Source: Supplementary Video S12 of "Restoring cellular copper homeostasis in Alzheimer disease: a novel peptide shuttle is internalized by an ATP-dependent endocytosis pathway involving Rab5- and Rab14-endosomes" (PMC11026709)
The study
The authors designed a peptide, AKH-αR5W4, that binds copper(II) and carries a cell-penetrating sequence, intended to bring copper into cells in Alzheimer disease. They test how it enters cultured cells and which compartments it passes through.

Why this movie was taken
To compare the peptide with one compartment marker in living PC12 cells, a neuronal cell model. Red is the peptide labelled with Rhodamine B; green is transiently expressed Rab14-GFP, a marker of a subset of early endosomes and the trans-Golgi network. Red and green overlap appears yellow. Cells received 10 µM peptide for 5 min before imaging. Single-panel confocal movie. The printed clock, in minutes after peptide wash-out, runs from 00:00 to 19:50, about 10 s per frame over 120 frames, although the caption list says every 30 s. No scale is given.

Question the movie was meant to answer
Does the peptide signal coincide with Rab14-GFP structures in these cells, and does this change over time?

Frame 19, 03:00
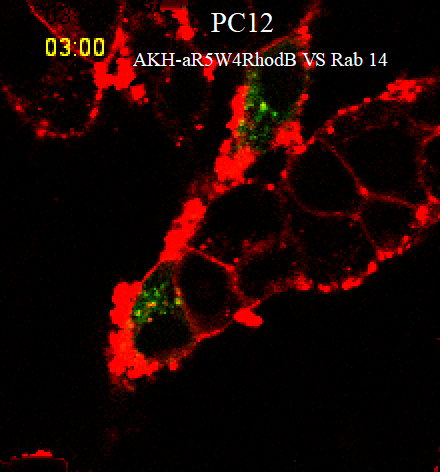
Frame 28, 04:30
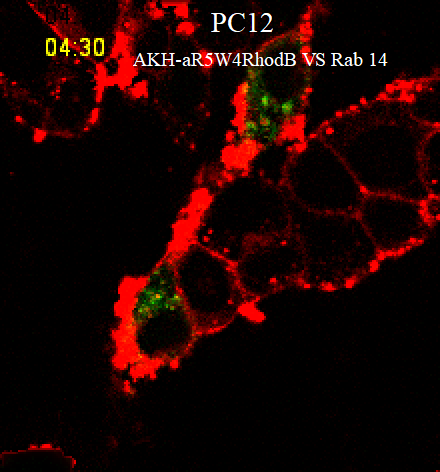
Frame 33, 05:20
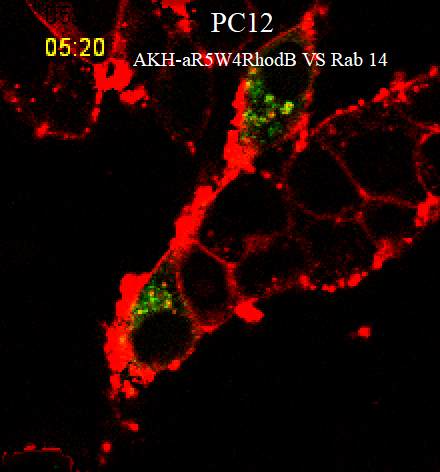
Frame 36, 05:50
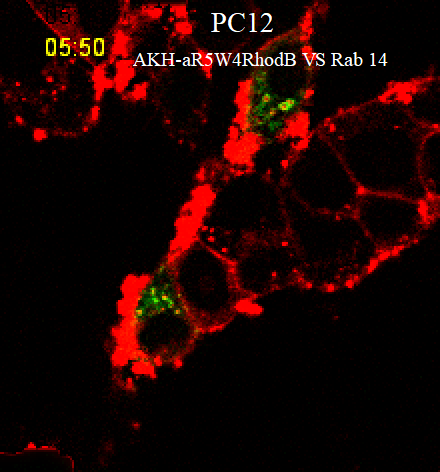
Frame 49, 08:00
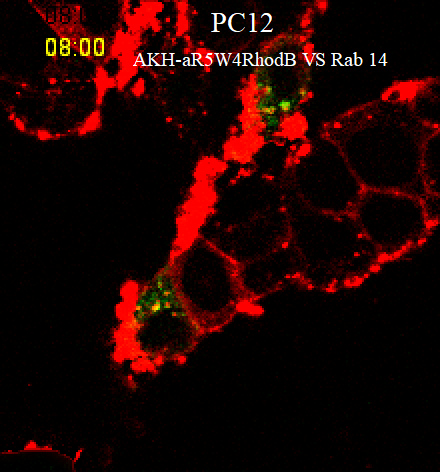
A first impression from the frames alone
Diffuse peptide fills the cytoplasm but stays out of the nucleus, which does not fit freely diffusing cytosolic peptide. Frames: this cell is nearly dark inside at the start and ends with a grainy, diffuse peptide signal right up to a nucleus that stays clearly darker, at every focus level crossed late in the movie. Established knowledge: a labelled peptide of a few kDa should pass nuclear pores within seconds to minutes. Inference: my notes favoured free cytosolic entry, but sustained nuclear exclusion suggests that much of the signal is held in the cytoplasm. It could be bound to RNA or other polyanions, adsorbed to ER or mitochondria (Rhodamine B is cationic and lipophilic), in vesicles too small to resolve, or a cleaved dye fragment. This matters because only peptide free in the cytosol could deliver copper there.

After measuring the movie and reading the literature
Peptide haze in cytoplasm, little in nucleus
In one nerve-like cell the red dye of a copper-carrying peptide spreads through the cytoplasm over 20 minutes while the nucleus stays about 14-20 times dimmer apart from a faint central spot, but the movie cannot show what holds the dye back or whether the peptide is still intact.

What decides the mechanism was not measured: there is no bleaching recovery, no marker for ER, mitochondria, RNA or nucleolus, no viability dye and no test that peptide and dye remain joined. What follows is a description of one cell with an inference attached.

That cell, without visible Rab14-GFP, gains peptide signal throughout its cytoplasm. Its early rise coincides with a change of focus or shape, but from about frame 31 to the end the signal goes from 71 to about 131 display counts, with little saturation. Of six interior sites probed, only this one rises steadily.

The nucleus stays dark: 5, 6 and 8 counts beside 71, 108 and 131 of cytoplasm, a background-subtracted ratio near 0.05 at all three times. Black-level clipping means the true ratio is probably higher. Two neighbouring nuclei also brighten, so part of the nuclear signal may be stray light. Surface light does not explain the cytoplasmic haze, which would then veil the nucleus too.

The first reader missed a round spot about 1.7 um wide in the middle of this nucleus, two to three times brighter than its surroundings. It is clear in one of four nuclei tested and weak in a second. It may be a nucleolus containing dye, or a fold of cytoplasm.

The likeliest reading is that most dye is held in the cytoplasm. The fine grain persists for minutes, but small vesicles would do the same, and so would free dye excluded from organelles. The grain therefore does not decide. The argument rests on the dark nucleus. The cationic-dye idea is weakened because the Methods name Lissamine Rhodamine B.

The full result repeated in none of five other PC12 movies. Rab7 gave a ratio of 0.05 in one cell without a steady rise; three movies had backgrounds too bright for ratios, one giving 0.57. Hazy cytoplasm beside darker nuclei is visible by eye in all five.

The paper counts vesicles and favours endocytosis. Fig. S4 prints this cell without comment. In its Rab5 row one very bright cell's nucleus reddens by 20 min, which speaks against general exclusion and allows either saturable binding or damage.

Mixed diffuse and punctate signal is known for labelled arginine-rich peptides, including quenching caveats, and cytosolic plus nucleolar signal for (GR)20, while R12 fills both compartments. What remains new is a single-cell time course for this peptide. It cautions against reading haze as free peptide, or as copper delivery, but does not settle either.

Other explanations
(1) Small unresolved vesicles or recycling membrane only, about 25%: fits the persistent grain and the authors' endocytosis model; nucleus dark because vesicles do not enter. Against: does not explain the spot, unless that is a cytoplasmic infolding. Not separable from the best reading here. (2) Cell damage with dye leaking in and binding, about 10%: the cell fills more than most neighbours and adjoins heavy surface aggregates; against: it keeps its shape for 20 min; no viability dye. (3) Out-of-focus surface light, about 5%: contradicted for the haze by the dark nucleus, but may supply much of the nucleoplasmic 5-8 counts. (4) Free intact peptide at equilibrium, under 5%: contradicted by the ratio of about 0.05, subject to black-level clipping. (5) A cleaved dye fragment: untested; it too would have to be retained. (6) Mitochondrial or ER partition of a cationic dye: untested; weakened for mitochondria because Methods name Lissamine Rhodamine B, which is sulfonated (established knowledge), though the peptide itself is cationic and the paper cites the dye's lipophilicity.

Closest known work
Nearest opened: PMC4738315 (passages): rhodamine- or fluorescein-labelled penetratin, Tat and Arg9 give diffuse cytosolic plus punctate signal at high concentration; peptides found in lysosomes and to some extent cytosol and nucleus; self-quenching misleads localisation. Same: mixed diffuse and punctate pattern. Left as new: a rising haze with a nucleus/cytoplasm ratio near 0.05 for this peptide, in one cell. PMC6109075 (passages): (GR)20 in cytosol and nucleoli; (PR)20 in nucleoli through RNA; R12 in both cytosol and nucleus. Same: possible cytosol-plus-nucleolus pattern. Differs: longer peptides, R12 not excluded. PMC6009097 (passages): N50-sC18* in cytosol, nuclei and nucleoli; differs, nuclear-targeted by design. PMC11026709 (source, opened in part): prints this cell without comment. PMC5910404: listed only, not opened.

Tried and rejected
The six-fold rise from the first frames was dropped as a headline because focus or shape changes early. Segmentation of frames 1-10 failed. Texture correlation of 0.58-0.69 was inflated by the membrane gradient; replaced by residuals, which still cannot tell bound from free dye. Ratios in GPN, NaN3 and BafA1 (-0.81 to 0.57) were rejected for background, including those that looked favourable. The second cell's spot lacks a matched null and is not counted as a repeat. Fig. S4 nuclear filling was judged by eye. Seven relevant searches returned no direct match; this is a limited search of titles and abstracts.

